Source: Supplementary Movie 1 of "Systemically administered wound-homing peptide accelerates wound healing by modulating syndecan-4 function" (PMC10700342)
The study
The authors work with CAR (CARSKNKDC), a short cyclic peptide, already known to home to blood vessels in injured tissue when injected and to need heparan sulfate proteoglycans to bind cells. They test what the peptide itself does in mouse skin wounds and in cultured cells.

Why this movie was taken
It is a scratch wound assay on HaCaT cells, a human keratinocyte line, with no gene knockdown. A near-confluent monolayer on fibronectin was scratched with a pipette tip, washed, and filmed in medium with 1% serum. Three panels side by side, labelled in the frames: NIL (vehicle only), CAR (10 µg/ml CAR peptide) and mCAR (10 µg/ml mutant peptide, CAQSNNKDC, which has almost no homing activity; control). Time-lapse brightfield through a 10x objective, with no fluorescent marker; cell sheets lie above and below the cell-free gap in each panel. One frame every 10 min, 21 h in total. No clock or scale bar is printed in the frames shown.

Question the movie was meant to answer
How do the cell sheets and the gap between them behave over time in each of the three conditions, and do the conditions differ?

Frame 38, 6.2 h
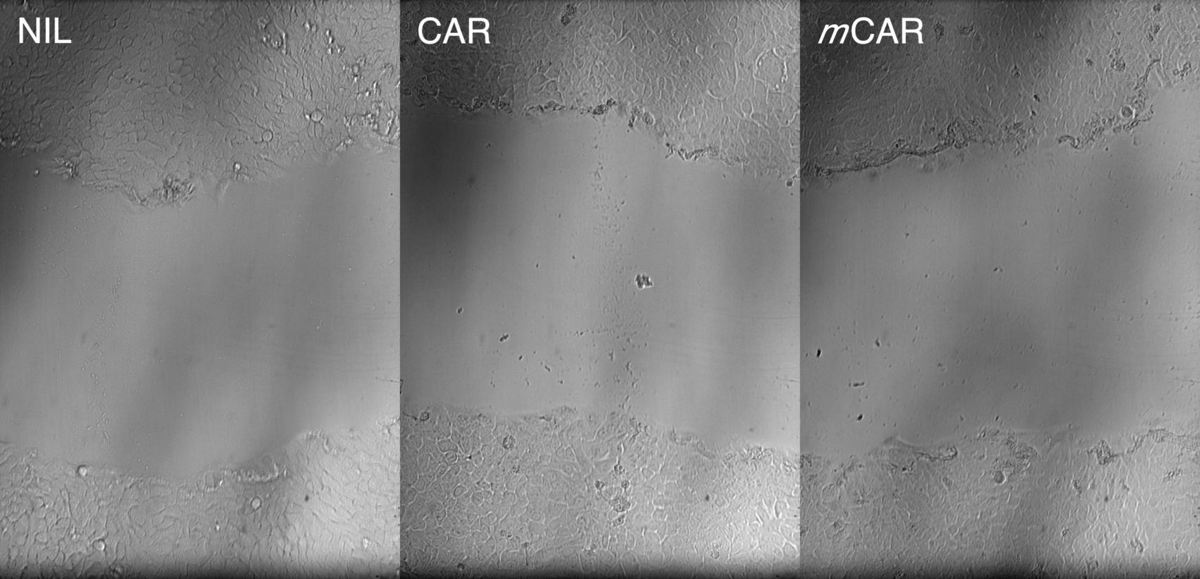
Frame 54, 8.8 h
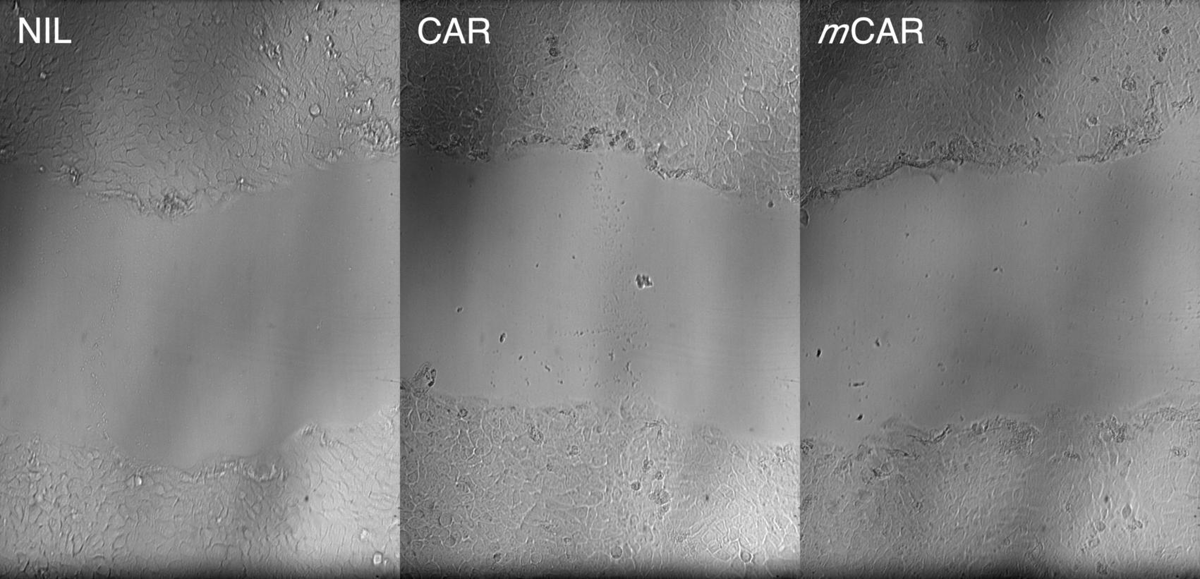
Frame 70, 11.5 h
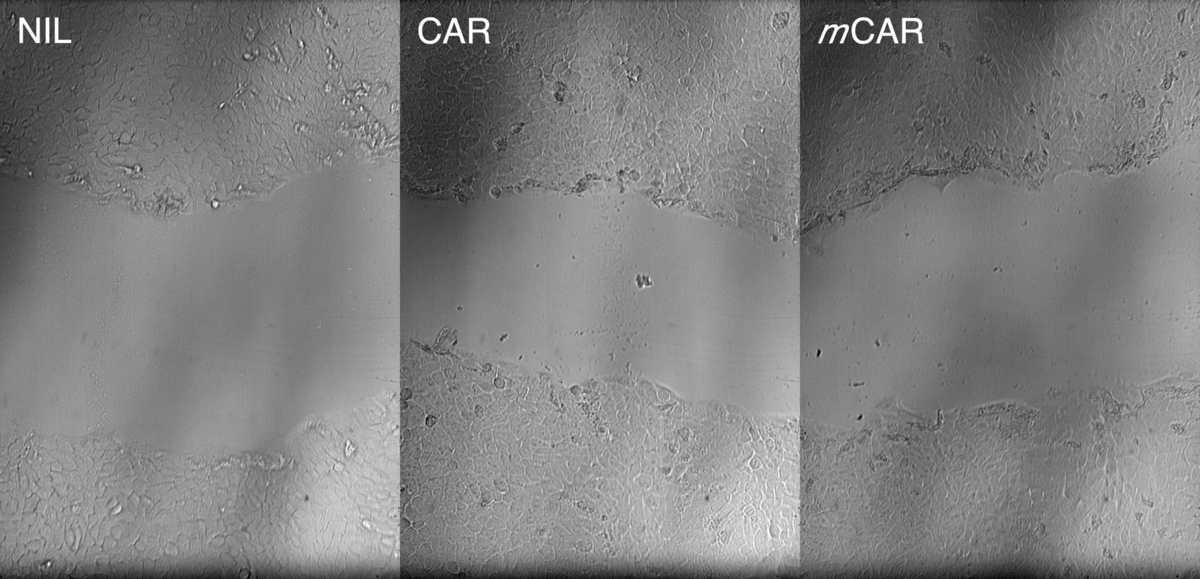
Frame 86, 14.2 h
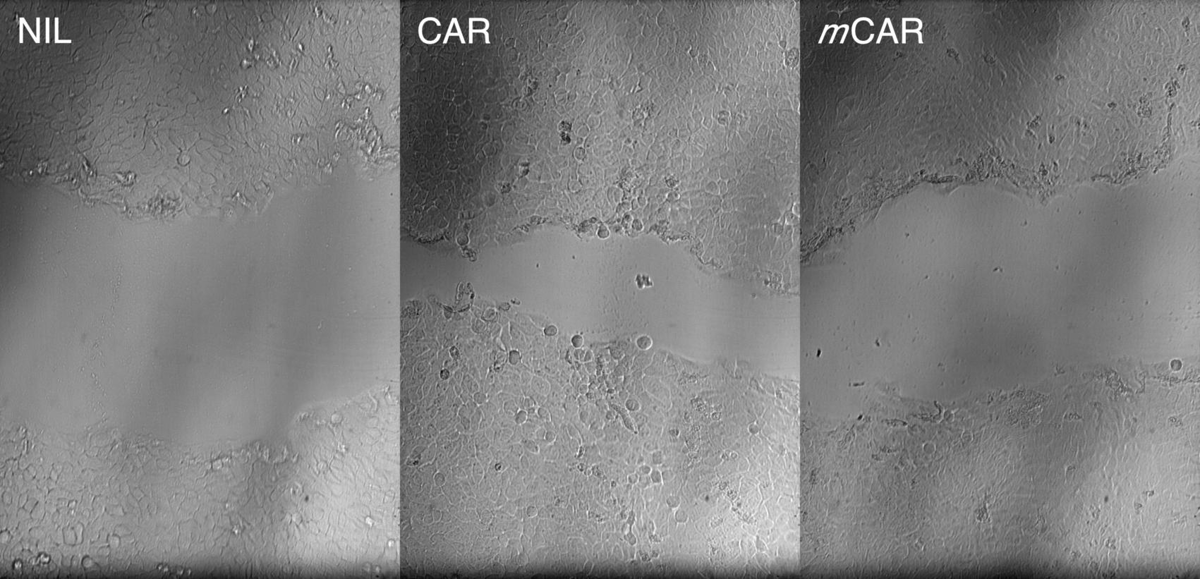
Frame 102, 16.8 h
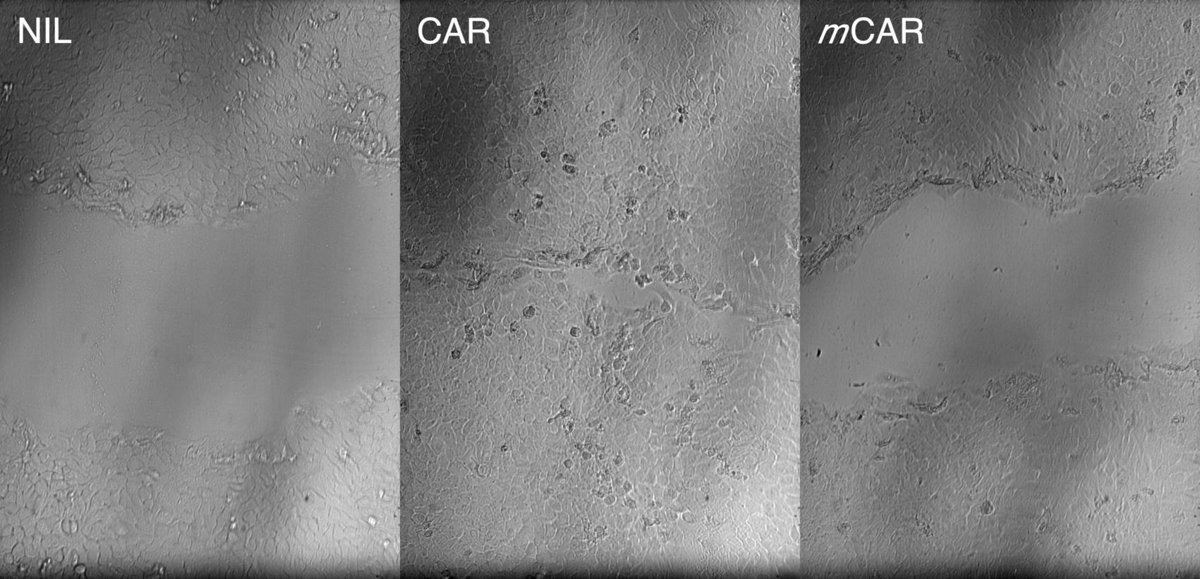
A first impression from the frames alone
CAR-treated keratinocytes lag for hours, then switch into fast inward migration. In the frames, CAR closes the smallest share of its gap until about 6 h. Its upper sheet then roughly trebles its inward speed near 7 h, and both sheets later exceed the best speed of either control while NIL slows. A peptide that simply engaged surface heparan sulfate or adhesions should act within minutes to an hour. A lag and switch suggest (inference) a slow step, such as receptor trafficking, new gene expression, matrix or growth-factor accumulation, or a threshold at which the whole sheet unjams. The early deficit also argues against a uniform pro-motility effect.

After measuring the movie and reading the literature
CAR peptide skin cells pause, then surge
Keratinocyte sheets given the CAR peptide close a scratch slowly at first and fast later, as the paper already reports, and in the main movie part of the pause is cells speeding up while sliding along the wound edge before they turn into the gap.

Limits first: each movie shows one well per condition, so there are three CAR wells without knockdown of SDC4 or ARF6, and one goes against the reading below. No test of cause can be run on these data.

The reader's observation holds in the main movie. CAR closes least of its gap by 6 h (17%, against 24% NIL and 27% mCAR) and about 97% by 16 h (NIL 40%, mCAR 57%). Both CAR margins pass the best control speed while NIL slows. The upper edge about doubles rather than trebles, and the lower edge ramps instead of switching. Debris rules out drift.

It is not new. The paper states that CAR cells show an initial suppression then a surge while controls slow, plots it in Figs. 3d and 7, and ties it to syndecan-4 and to ARF6 that first falls, then rises. Supplementary Fig. S7 adds whole-course speed and persistence. In the other raw movies, the control-siRNA CAR well of the syndecan-4 movie repeats the lag and surge; that of the ARF6 movie peaks at 4-8 h and then slows, with no late switch.

What the paper does not describe is direction in between. In the main movie's lower CAR sheet, cells accelerate from 5 to 12.5 px/h between 3 and 7 h while advancing only 1-2.6 px/h; they slide along the margin. The upper sheet slides the opposite way and turns inward near 7 h. Peak sideways speed beats all 30 comparison sheets in 5 of 6 CAR sheets, one only just. A sideways-dominated phase before the inward phase is present in 4 of 6 sheets, 2 of 3 wells. Against it: brief sideways-dominated episodes occur in 5 of 29 other sheets, one of them a vehicle sheet that also sped up late; faster sheets have larger sideways components anyway; and deep rows lead the margin in only some sheets.

I infer, at about even odds, that CAR slowly activates collective motility whose guidance by the gap comes later. The nearest parallel is serum-refed HaCaT, which burst into coherent motion peaking at 8-16 h; EGF-induced flocking starts after hours and needs transcription. The cells here had 24-36 h in 1% serum. ARF6 is already up by 1-2 h, so it alone may not set the timing. The slow step the reader proposed is plausible but unidentified. Early low speed is real in the syndecan-4 movie (2.2 and 2.6 against 5.3 and 5.4 px/h) but not in the main movie's upper sheet (7.6 against 5.9). Flow direction in the authors' replicate fields would settle the sideways phase.

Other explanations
1. Authors' account (about 75% as a necessary upstream step, compatible with the above): SDC4-ARF6-CYTH2 first lowers, then raises ARF6. For: ARF6-GTP dips at 10 min and reaches about 2.4x at 120 min, lost with SDC4 knockdown; migration effect lost with SDC4 or ARF6 knockdown. Against as the whole story: ARF6 is up by 1-2 h, but main-movie speed rises from about 4-5 h.

2. All-or-none switch near 7 h (about 10%): only the main upper sheet's inward component is abrupt; total speed ramps and sheets are out of step.

3. Field variation or scratch damage (about 25% for the sideways phase, 15% for the early deficit, under 5% for the late surge). For: n of wells is 3 and one fails; Fig. 3d early Nil vs CAR P=0.0499, CAR vs mCAR 0.19; the SDC4-movie CTRL NIL well also speeds up late (upper 3.0 to 6.7 px/h) and slides (5.0 px/h, lower).

4. Image artefact (under 3%): gap texture or debris shows no shift in the three CAR wells, though match scores fall to about 0.3 in the other movies and optical dust may contribute.

5. Fixed handedness (under 5%): does not repeat.

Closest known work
PMC10700342 (source, opened): the same lag then surge, as early and late cell speeds. Left as new: only the intermediate time course and the sideways phase.
PMC6131553 (passages opened), nearest outside paper: serum-refed quiescent HaCaT sheets show a delayed, sheet-wide coherent burst fastest at 8-16 h, with an EGFR requirement; differs in stimulus and in having no wound.
PMC12866692 (passages opened): EGF-induced HaCaT flocking begins several hours after EGF and needs new transcription; differs in stimulus.
PMC9371707 (abstract only): serum-driven sheet displacement on exit from quiescence.
PMC3605578 (abstract opening only): syndecan-4 phosphorylation controls Arf6 and integrin recycling.
PMC4799373 (abstract only): fibroblasts move tangentially along a wound edge; different cells and matrix.

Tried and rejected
Texture segmentation failed on debris, replaced in a check. A combined PIV run returned nothing and was split; a uniform rerun with counts printed 29 of 30 comparison sheets before output was cut, so its rank test was not seen and is not cited. Fixed handedness rejected. My earlier claim that deep rows lead was narrowed because a check does not support it in all sheets. My earlier 'repeats in 2 of 2' was narrowed to 1 of 2. Edge tilt would give only about 2 px/h in the main movie (inference from slope); in the ARF6 movie the wound is tilted, so components are less clean. PIV vectors in the SDC4-movie CAR well are sparse. ARF6-movie late gap values in quiet panels are unreliable. A chiral edge-flow search found no relevant biology.

